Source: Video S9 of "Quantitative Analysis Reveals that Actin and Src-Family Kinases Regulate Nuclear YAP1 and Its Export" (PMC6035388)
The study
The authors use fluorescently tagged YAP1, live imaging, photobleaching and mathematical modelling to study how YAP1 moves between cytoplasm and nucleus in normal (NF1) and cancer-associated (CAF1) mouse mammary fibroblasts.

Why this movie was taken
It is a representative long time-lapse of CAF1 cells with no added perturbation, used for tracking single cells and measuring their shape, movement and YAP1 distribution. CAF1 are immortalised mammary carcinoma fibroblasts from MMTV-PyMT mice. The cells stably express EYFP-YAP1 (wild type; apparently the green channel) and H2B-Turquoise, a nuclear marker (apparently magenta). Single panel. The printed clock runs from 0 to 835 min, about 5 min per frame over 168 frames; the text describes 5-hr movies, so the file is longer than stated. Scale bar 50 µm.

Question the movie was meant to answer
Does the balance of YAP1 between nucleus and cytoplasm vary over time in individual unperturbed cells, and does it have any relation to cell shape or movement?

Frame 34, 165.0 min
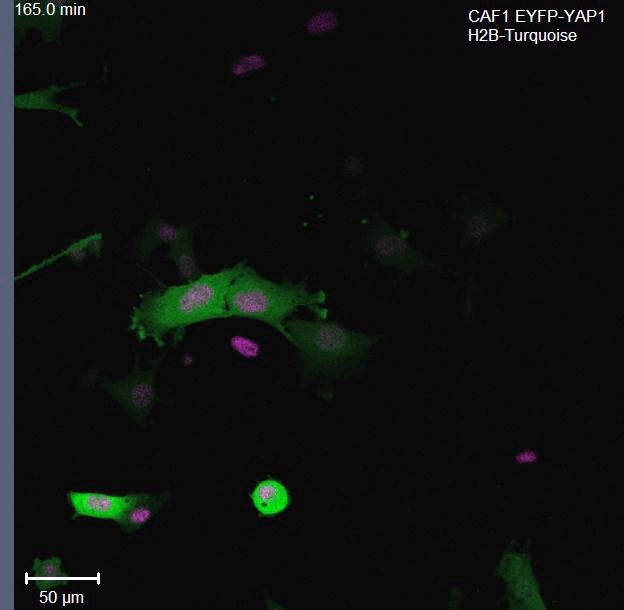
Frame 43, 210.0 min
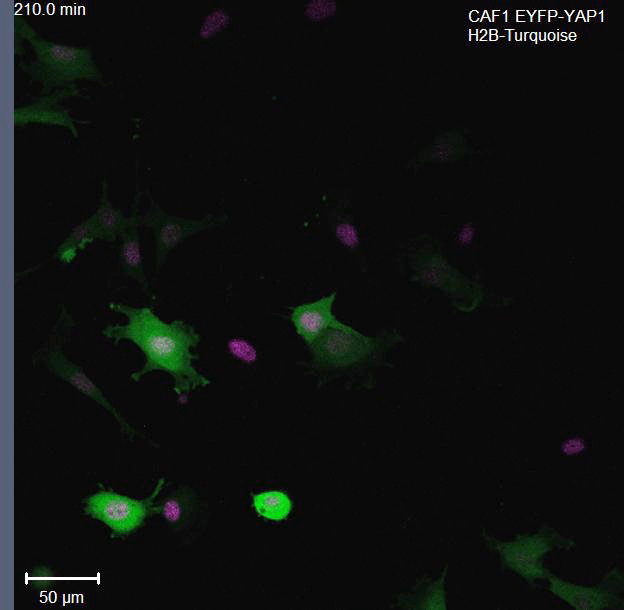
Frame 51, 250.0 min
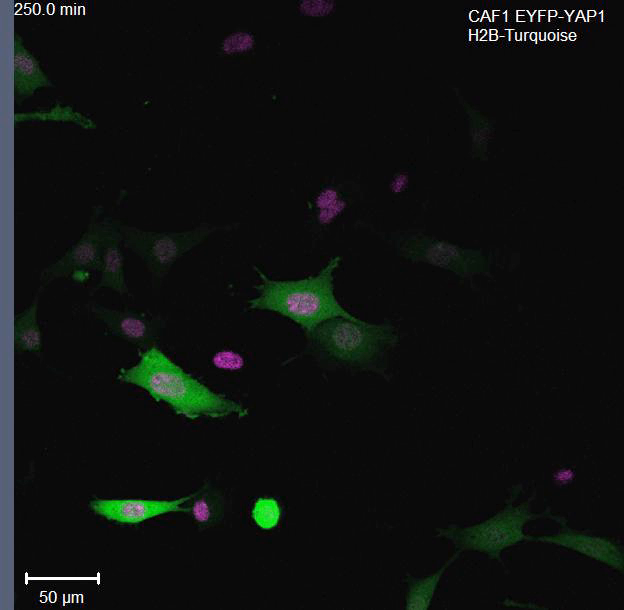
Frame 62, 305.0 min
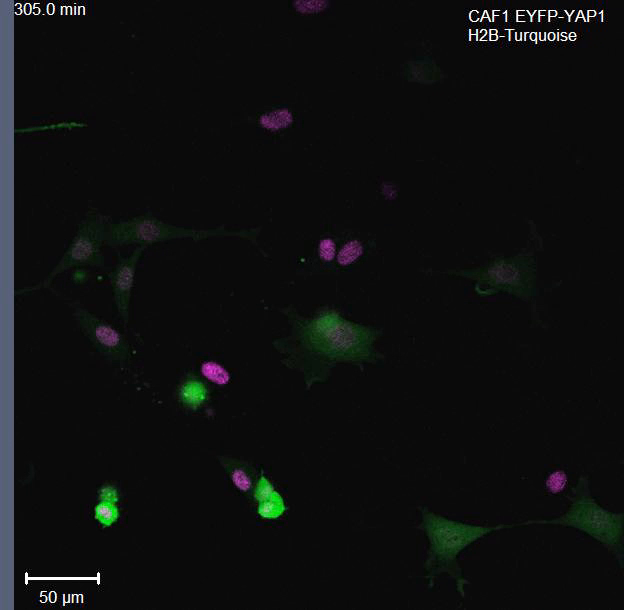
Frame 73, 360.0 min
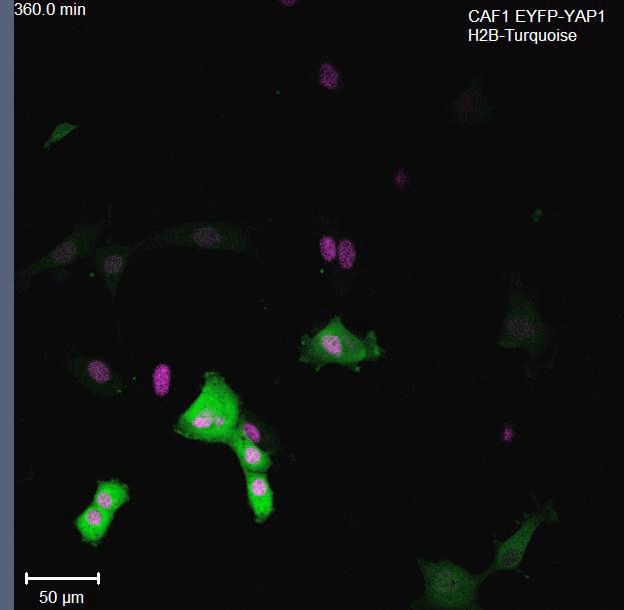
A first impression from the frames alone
Nuclear YAP1 may rise and then fall in the last 1-2 hours before cells round up. Seen, from the measurements in the notes: both partners of the separating pair rose from about 0.8 to 1.0-1.1 over 165-205 min. One fell to 0.85 by 250 min. Both then rounded within about 10 min of each other (by 280 and by 290 min). The cluster cell rose from 0.95 to 1.2 by 710-720 min, fell to 0.9 by 770 min and was a sphere by 775 min. The notes read each rise as a shape or tension event. Lined up on rounding, the peaks fall roughly 55-85 min beforehand, with the fall afterwards where it was followed. Established: YAP is phosphorylated by CDK1 around G2/M. Inference: part of the apparently spontaneous drift could be a cell-cycle phase, which would explain its weak relation to shape and speed. Only three cells are involved, one partner's mitosis is uncertain, and thickness contributes.

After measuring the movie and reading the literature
YAP1 swings before division: no clear link
Three fibroblasts showed nuclear YAP1 rise and at least partly fall before they rounded up to divide, but two of them share one event, the third had a bigger swing earlier, and three other dividing cells showed little or the opposite, so a link to the cell cycle is neither supported nor fully excluded.

The first reader saw nuclear YAP1 rise and then fall in three fibroblasts before they rounded up, and asked whether part of the spontaneous YAP1 drift is a cell-cycle phase.

First, what counts against a simple dismissal. Against a strict background of cells well away from division, the pre-rounding swings of A and E are matched in only 7-8% of two-hour windows, and if all three cells are treated as independent some pooled tests are positive (p 0.005-0.04). Direct outline measurement supports shape coupling in only 6 of 19 tracks and contradicts it in 5. No cell-cycle, mechanical or depth measurement can be made from this movie.

The swings are there. Corrected for nuclear-marker leakage, the left partner goes 0.70, 1.06, 0.86; the right partner 0.66, 0.99, then a plateau near 0.89; the cluster cell 0.75, 1.19, 0.94. All three round up, and both partners later contain more than one nucleus.

Three facts weaken the pre-mitotic reading. The partners are not independent: they are separate cells that collide, pile up and then pull apart, and both peak at the separation. In the right partner the nuclear signal barely changes while its ring dims as it spreads and its brighter neighbour leaves. In the left partner the rise is genuine on its far side, and the fall accompanies retraction from 5619 to 3429 pixels. The cluster cell had a larger swing 150-180 min before rounding, ending as it ran into the cluster. And of six scorable dividers, three show the pattern; the bottom-left and bottom-middle cells show little, and the one NF1 divider falls and then recovers. Counting the colliding pair once and including every scored CAF1 divider, the group does not exceed background (p 0.14-0.53 for rise and fall; 0.09-0.16 for rise alone). The score does detect the cluster cell's visible earlier swing (0.46). Windows overlap, so p values are descriptive.

The simplest account is ordinary drift with contact, shape and thickness parts; which part dominates is untested outside the left partner. The source paper plots this drift and an average link to shape with wide scatter (Figure 5), without aligning on division in the text found. Another paper followed native YAP through mitosis and its exit, and one shows nuclear YAP in newly divided blastomeres.

Verdict: real swings in three cells, two independent events; pre-mitotic reading not supported, small effect not excluded.

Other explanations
1. Pre-mitotic (G2) YAP1 phase: about 10%. For: A, B and E peak 65-90 min before rounding; the p values of a check. Against: A and B are one event; E's bigger peak lies outside the window; BL, BM and the NF1 divider do not follow; p 0.09-0.53 after counting A/B once. Small numbers cannot exclude a small effect.
2. Ring, thickness or neighbour contamination as the whole account: about 20%. For: B's nuclear signal hardly changes; ring brightness runs against N/C in 15 of 19 tracks. Against: A persists with the far-side ring and its nuclear signal rises 91 -> 104.
3. H2B bleed-through into green: real (about 0.2 of magenta) but the swings remain with correction 0, 0.2 or 0.3.
4. Field-wide focus or laser drift, since A, B and BL all peak near 205 min: non-dividing track 10 stays at 0.99-1.04 over f25-41; only one steady bright control, so a local effect is not excluded. No frame repeats.
5. Detachment rather than mitosis: B shows two nuclei by f79-80 and A several, so mitosis is likely for both, abnormal for A.

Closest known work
PMC6035388 (source, opened): spontaneous N/C drift and its average link to shape, same cells; not aligned to division.
PMC7486942 (opened by passages): nearest other paper. Native YAP fluctuates and shows localization-resets of 0.5-2 h triggered by contractility, calcium or mitosis; N/C plotted for 24 divisions. Differs: epithelial cells, mitosis and mitotic exit; no rise and fall 1-2 h before rounding in the passages read.
PMC8767199 (opened by passages): daughter blastomeres both have nuclear YAP after division. Differs: embryo, after division.
PMC5289939 (not opened; abstract only): cell shape and YAP localisation.
PMC6511010 (could not be opened).
Left as new if true: only a pre-rounding rise in fibroblasts, which the data here do not support.

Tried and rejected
Automatic tracking broke at the A/B collision and in rounded phases, so seeded chains were used; a first pass before f17 jumped nuclei and was discarded. Bleed-through, general field drift and repeated frames were tested and do not explain the swings. Half-ring sampling: neighbour contamination explains much of B, not A. My first background set included recent daughters and two nuclei of one cell; it was replaced by a stricter set, which favoured the finding more. My first claim of general shape coupling was narrowed after direct outline measurement. N/C after rounding was ignored (no nuclear compartment, out of focus). H2B-only dividers carry too little EYFP.

